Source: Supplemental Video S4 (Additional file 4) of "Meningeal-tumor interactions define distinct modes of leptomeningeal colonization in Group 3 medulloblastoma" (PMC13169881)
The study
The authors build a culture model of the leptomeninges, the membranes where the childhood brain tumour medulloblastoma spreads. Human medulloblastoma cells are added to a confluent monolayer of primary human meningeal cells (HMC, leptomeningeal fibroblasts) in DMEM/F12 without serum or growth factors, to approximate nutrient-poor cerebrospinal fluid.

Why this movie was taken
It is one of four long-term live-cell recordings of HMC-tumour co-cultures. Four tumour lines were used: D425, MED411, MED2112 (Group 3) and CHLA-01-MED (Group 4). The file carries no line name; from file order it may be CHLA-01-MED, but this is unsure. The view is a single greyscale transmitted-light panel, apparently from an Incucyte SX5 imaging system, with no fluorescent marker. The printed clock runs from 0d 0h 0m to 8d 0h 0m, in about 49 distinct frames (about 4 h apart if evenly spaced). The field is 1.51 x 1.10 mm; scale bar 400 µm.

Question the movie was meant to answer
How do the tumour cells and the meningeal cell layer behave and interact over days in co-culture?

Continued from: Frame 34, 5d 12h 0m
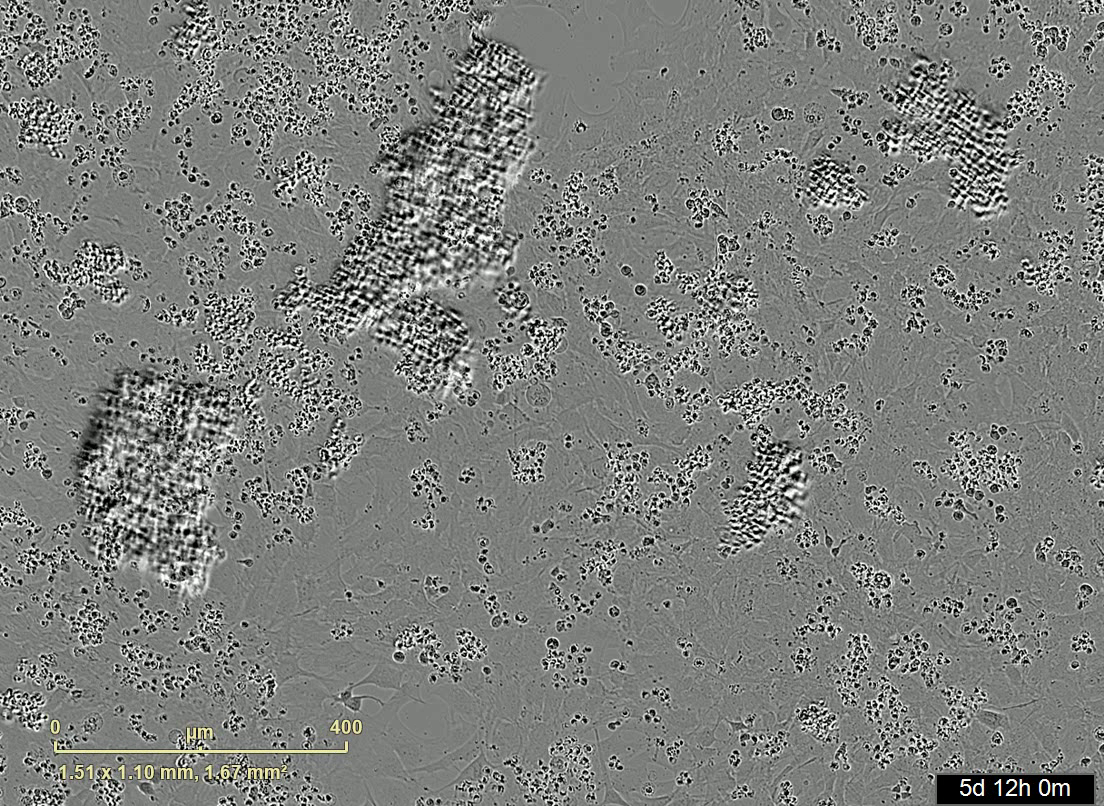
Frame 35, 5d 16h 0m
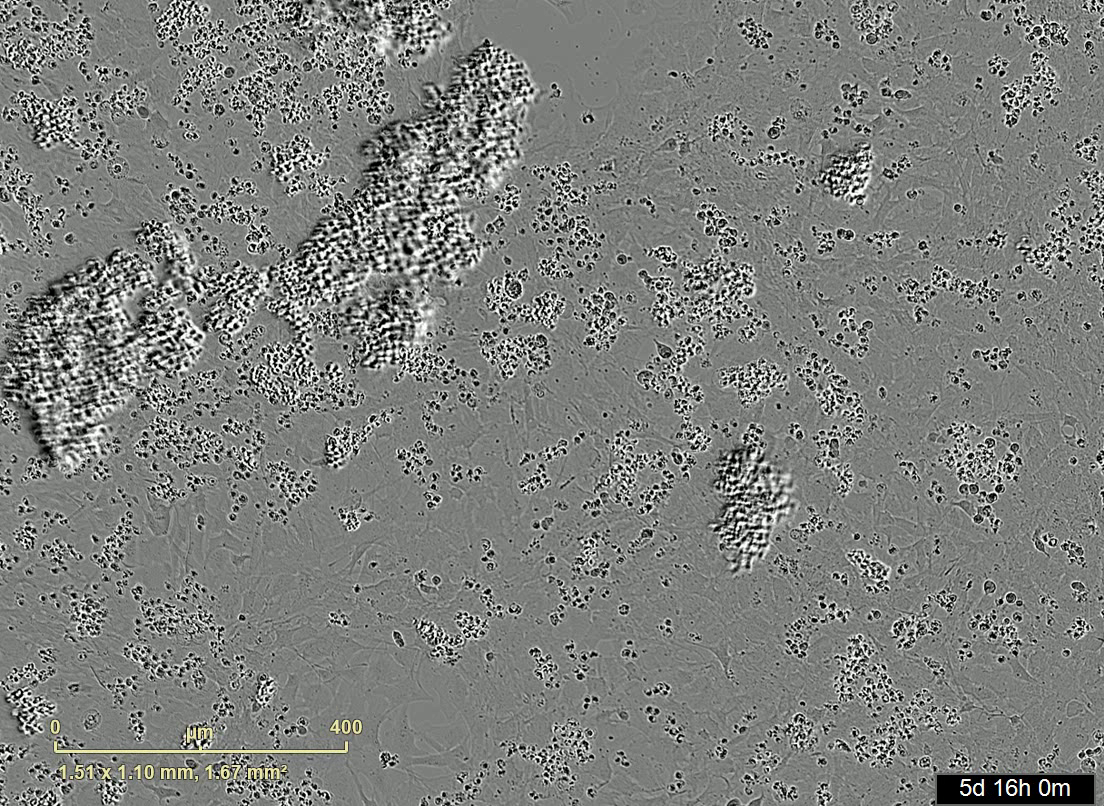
The tumour rafts are becoming unevenly lodged on the meningeal layer: the large upper raft nearly stops, while others still drift freely. It keeps its slant and length (about 430 µm) and much of it comes into sharper focus, with its lower tip now beside a group that had stayed put through the last interval. The left-hand raft, by contrast, moves nearly 200 µm and comes to rest on or against smaller held groups, so the two rafts are almost bridged. Sticky surfaces, matrix or debris could now be catching them, but after earlier settling reversed, renewed adhesion remains a guess. The upper right-hand raft has gone from its place and another lies at the top edge, so local tumour gain or loss here mainly reflects transport.

Many small groups stay in place, with intact round cells among granular ones. The HMC remain spread beneath them; near the lower gap a branched cell is no longer visible, suggesting it spread or moved away, while the upper gap persists.

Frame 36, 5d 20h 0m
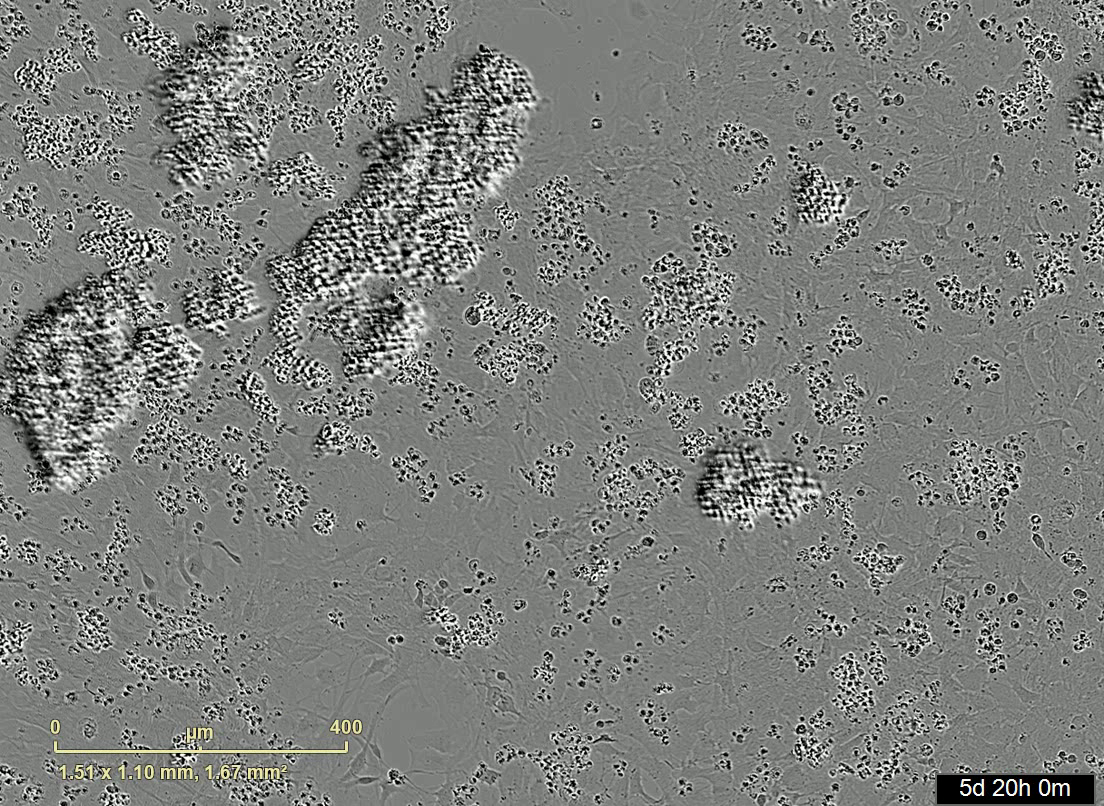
The two largest tumour rafts now stay put, which strengthens the case that they are lodging on the meningeal layer, whereas smaller pieces still drift. The upper raft keeps its slant, length and position, and the left-hand raft holds its place while the cleft along its side largely closes. The near-bridge between them breaks as the group in the middle draws into a more compact island and separates from the upper raft. Cohesion within the pieces, or pulling by the HMC beneath, could do this; either would fit stronger holding within groups than between them.

Transport continues elsewhere: the lower right raft turns by roughly a right angle, and a raft about 220 µm long appears at upper left, perhaps the one previously at the top edge. New material there is therefore not evidence of growth.

The HMC remain spread, with several darker spindle or branched cells now visible near the lower gap, possibly fibroblasts changing shape. A few full-sized round tumour cells persist, but most isolated round bodies are now shrunken, with dark cores about 7 µm wide against 11-12 µm at day 1, which fits dying cells better than healthy ones.

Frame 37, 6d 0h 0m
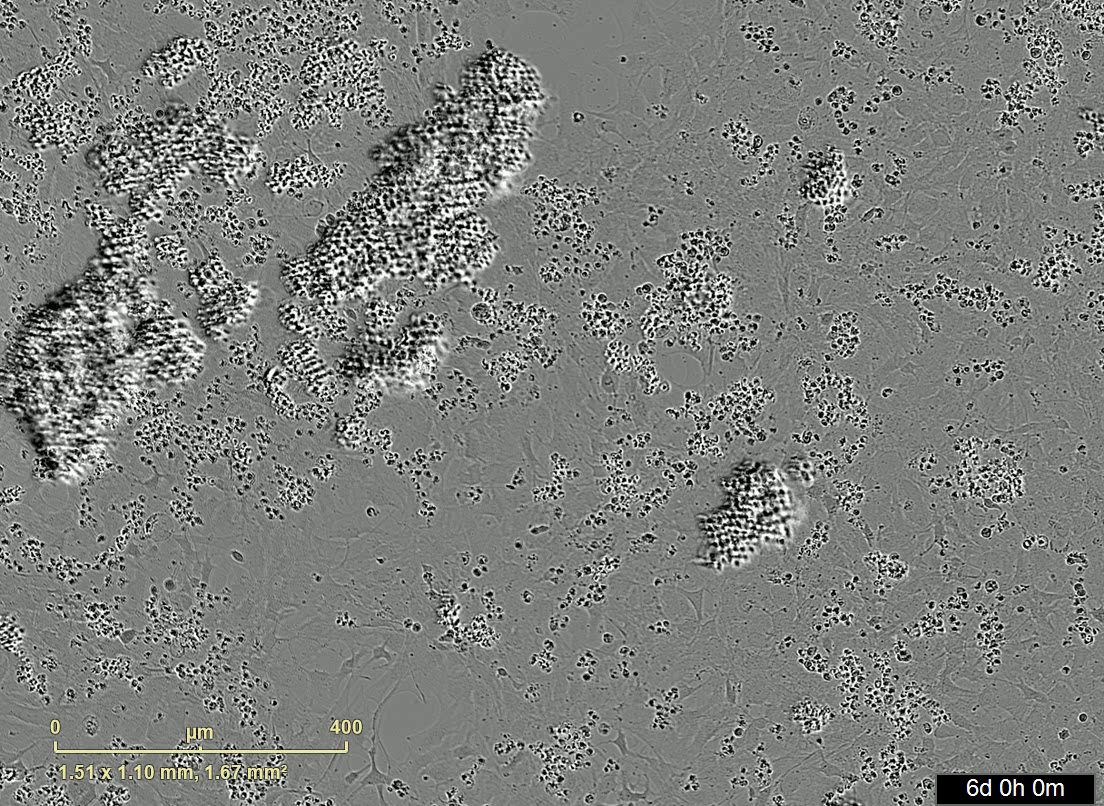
The tumour rafts are joining and separating while the largest ones stay in place, so material on the meningeal layer is held to varying degrees. The upper-left raft swings round and comes to rest against smaller groups that had already been held there. Together they form a neck to the left-hand raft, which holds its position. This looks like drifting material being caught by sticky or lodged material, not growth. Cohesion also has limits: the upper raft keeps its slant and shifts only slightly, but the tail below it breaks into separate rounded clumps and an open ring. The lower right raft turns again, so it is still poorly anchored.

In better focus, much of the upper raft resolves into rounded bodies that look smaller than the 12-15 µm cells at the start. Shrunken dying cells would fit, but small living cells remain possible.

The HMC stay spread. Two dark spindle cells at lower left are gone from their places, while a slender cell with long processes now borders the lower gap, consistent with continued fibroblast remodelling.

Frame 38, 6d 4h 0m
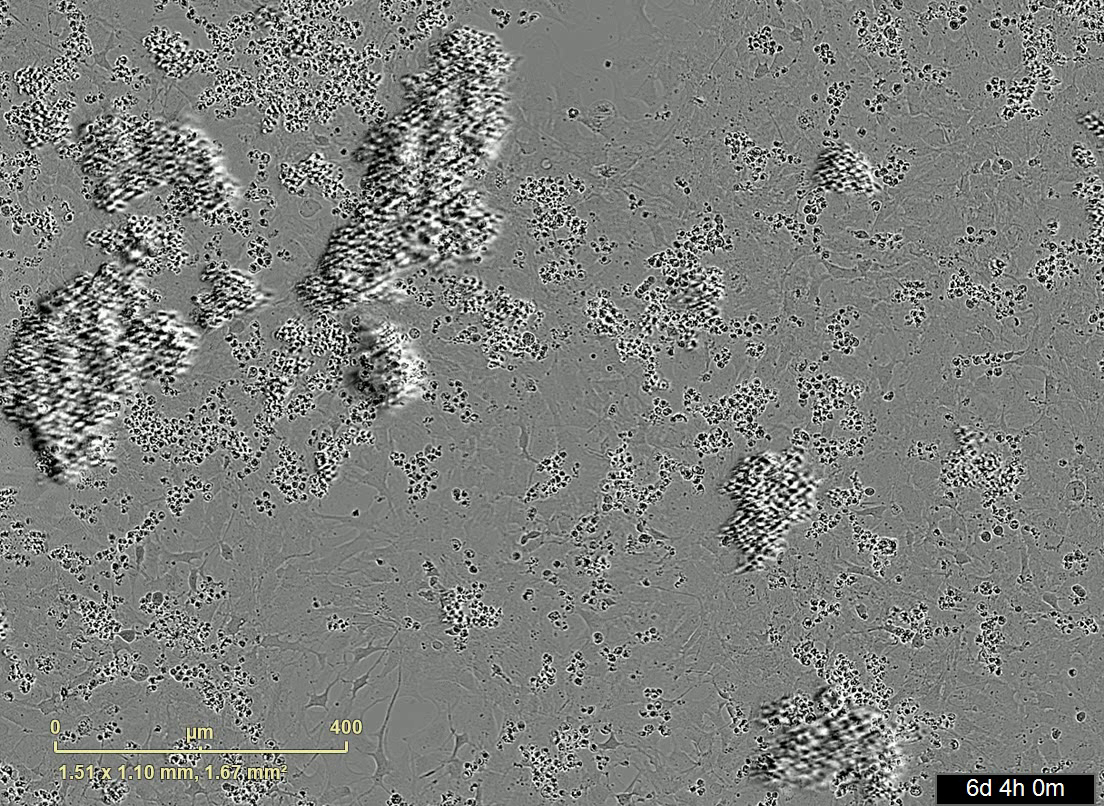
The links between the tumour rafts are giving way again, so the capture I described at 6d 0h was only partial. The neck parts: the upper-left raft changes outline and withdraws, leaving a small separate clump in between, while the left-hand raft keeps its place for another interval. The upper raft stays in one piece at about 450 µm but pivots to a steeper slant, so it is not fixed along its length. Its former tail gathers into a rounded island roughly 100 µm across, and the open ring beside it is replaced by scattered small groups. Cohesion within the pieces still seems stronger than the contacts joining them.

A blurred raft about 200 µm wide now lies over held groups at lower right, probably drifted in from outside the view; growth could not produce it in 4 h.

The HMC remain spread, with long-processed and stellate cells around the persistent lower gap. Full-sized round tumour cells are now a small minority of the isolated bodies, fewer than one in ten, so most of the loose material is probably dying or dead, though no marker confirms it.

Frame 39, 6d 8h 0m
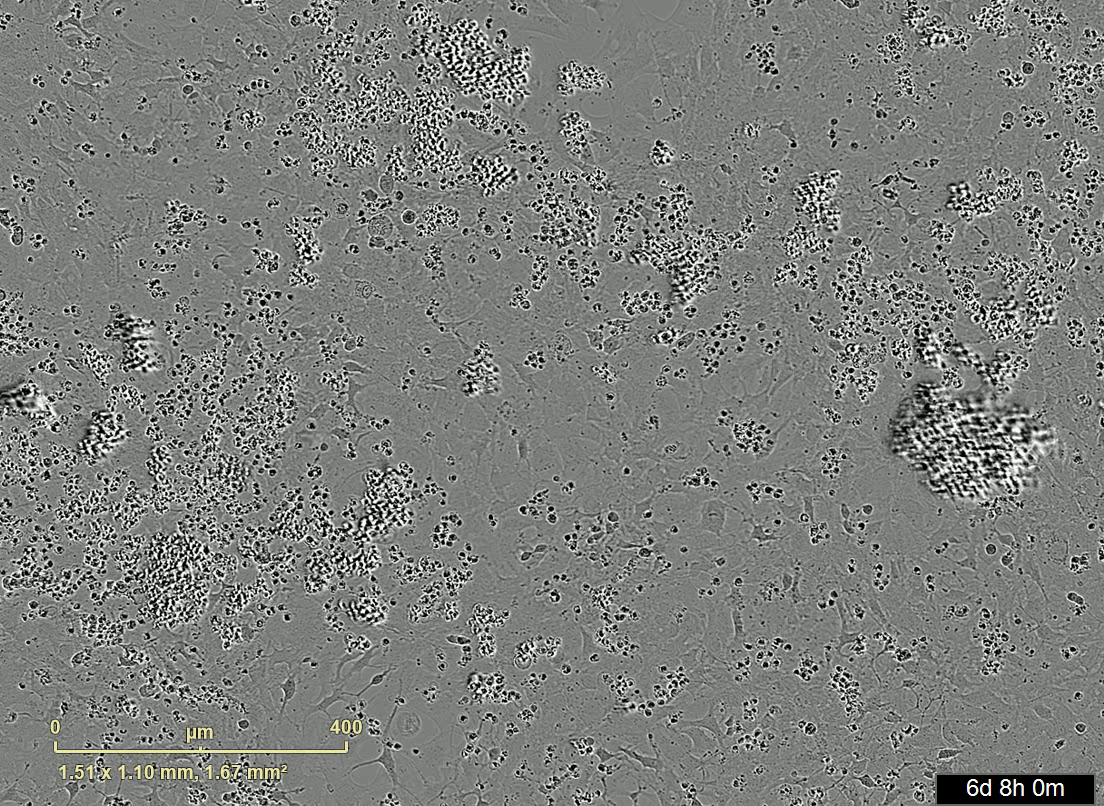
A second abrupt redistribution sweeps most tumour material across the meningeal layer, much as at 5d 4h. The long upper raft, the left-hand raft and the upper-left raft are all gone from their places within 4 h. Small clumps and loose single bodies now spread widely, most densely at lower left, and one thick raft about 230 µm wide lies at the right. All three companion recordings are also disturbed in this interval, though far less, so handling of the plate or a medium change is the likeliest cause, with the material here lying unusually loose. Some rafts probably broke up, although others could have left the view, so this is evidence of neither growth nor death.

Many smaller groups moved too, so the lodging and anchorage I inferred from 5d 12h onward were mostly weak and temporary.

The HMC withstand the disturbance: at upper left, where raft material has cleared, a largely continuous sheet of spread fibroblasts is exposed. A few full-sized round tumour cells persist among the granular clumps and shrunken bodies, with a vacuolated or granular cell over 30 µm wide among them; its identity is unclear.

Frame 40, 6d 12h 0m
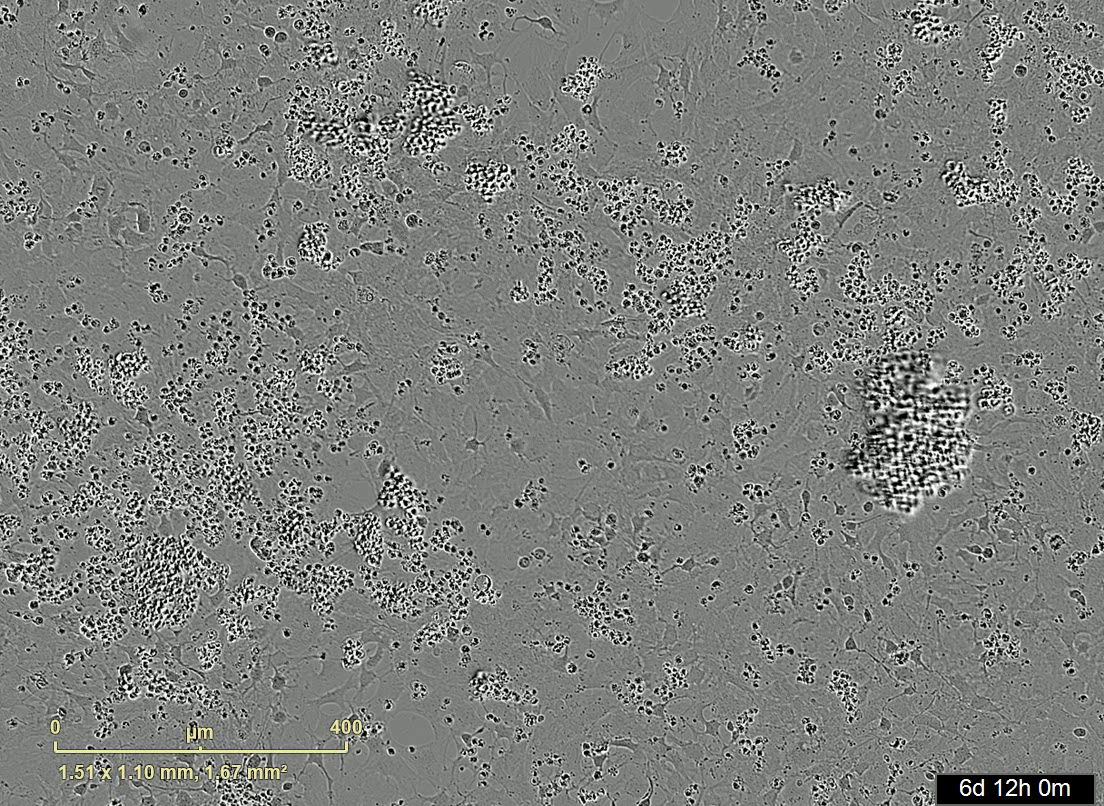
The tumour material is settling after the second redistribution, and loose bodies are gathering into small groups on the meningeal layer. At lower left and across the centre, scattered single bodies draw into rosettes and short chains, and the blurred clumps at far left are replaced by flatter, sharper groups. Cell-cell stickiness probably drives this, with gentle drift or movement of the HMC beneath bringing pieces together; 4 h of growth is not needed to explain it.

Holding is again uneven. Several compact groups at upper centre, upper right and lower left stay almost where they were, while the thick right-hand raft, about 220 µm long, shifts by roughly 80 µm and swings upright without breaking up. Given earlier reversals, the still groups may be only temporarily lodged.

The HMC remain spread and keep changing shape: spindle and stellate cells are now visible around the upper gap and in the centre, perhaps migrating or partly retracting fibroblasts. Some full-sized round tumour cells persist, but about nine in ten isolated bodies are smaller, so surviving cells are probably a minority.

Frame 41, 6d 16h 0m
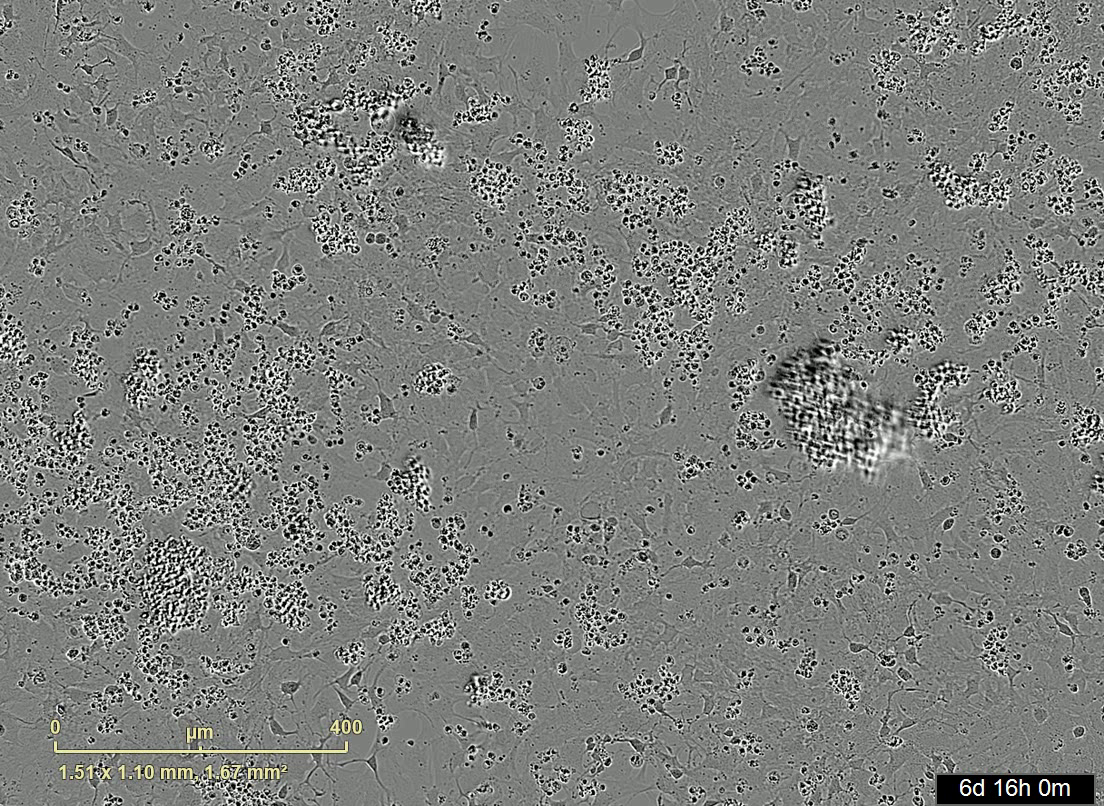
The tumour groups continue to consolidate on the meningeal layer, but the largest raft is still not anchored. It moves roughly 100 µm toward the centre of the field and tilts from upright to slanting, at nearly the same length of about 220 µm. Cohesion within it therefore still exceeds its hold on the HMC, and drift explains the motion better than crawling. A curved, sharper clump now lies where the raft had been; it was either hidden beneath or shed from it, so it is not evidence of growth.

Smaller groups hold unevenly. Several at upper right and left of centre barely move, one above the raft swings upright, and the compact upper clump loses much of its bulk. At lower left, bodies gather into rounder islands with clearer spaces between them, consistent with continued cell-cell stickiness.

The HMC exposed by the raft's shift remain spread. Branched cells with long processes stand out near the upper and lower gaps, so these probable fibroblasts are still remodelling.

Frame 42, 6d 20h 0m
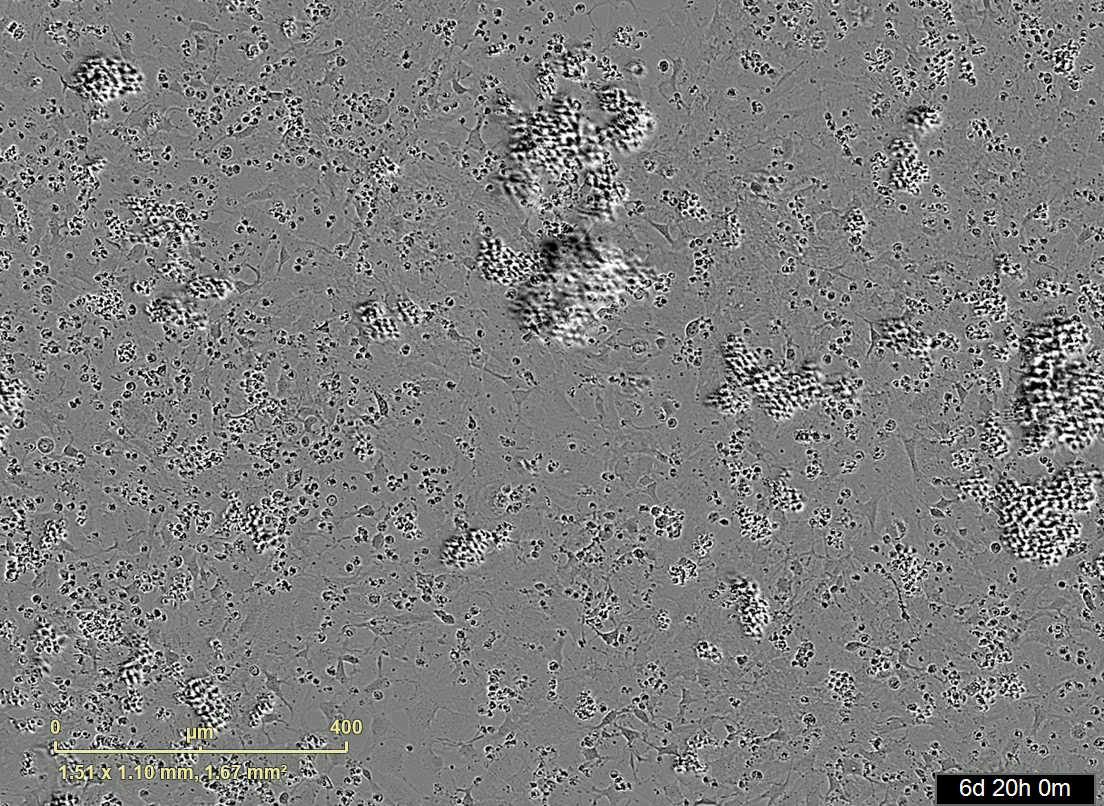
A third abrupt redistribution lifts and resettles most of the tumour material, so the groups that consolidated from 6d 12h to 6d 16h had not gained a lasting hold on the meningeal layer. The dense lower-left field thins sharply and the broad central group is gone. The slanting raft has left its place too, while thick, partly out-of-focus rafts up to about 200 µm across now lie at upper centre and at the right edge. The companion recordings are disturbed over the same hours, again less severely, so fluid flow from plate handling fits best. The new rafts could be swept-together groups or arrivals from outside the view, so their bulk is not evidence of growth, nor the cleared areas of death.

The HMC stay behind as spread, thin cells where the central group and raft had been, so they still hold the substrate far better than most tumour cells hold them. Many round tumour bodies remain, singly or in small clusters, but most are shrunken and only about one in ten is near the early cell size. Large granular cells also persist, perhaps fibroblasts containing debris, but their identity is unproven.

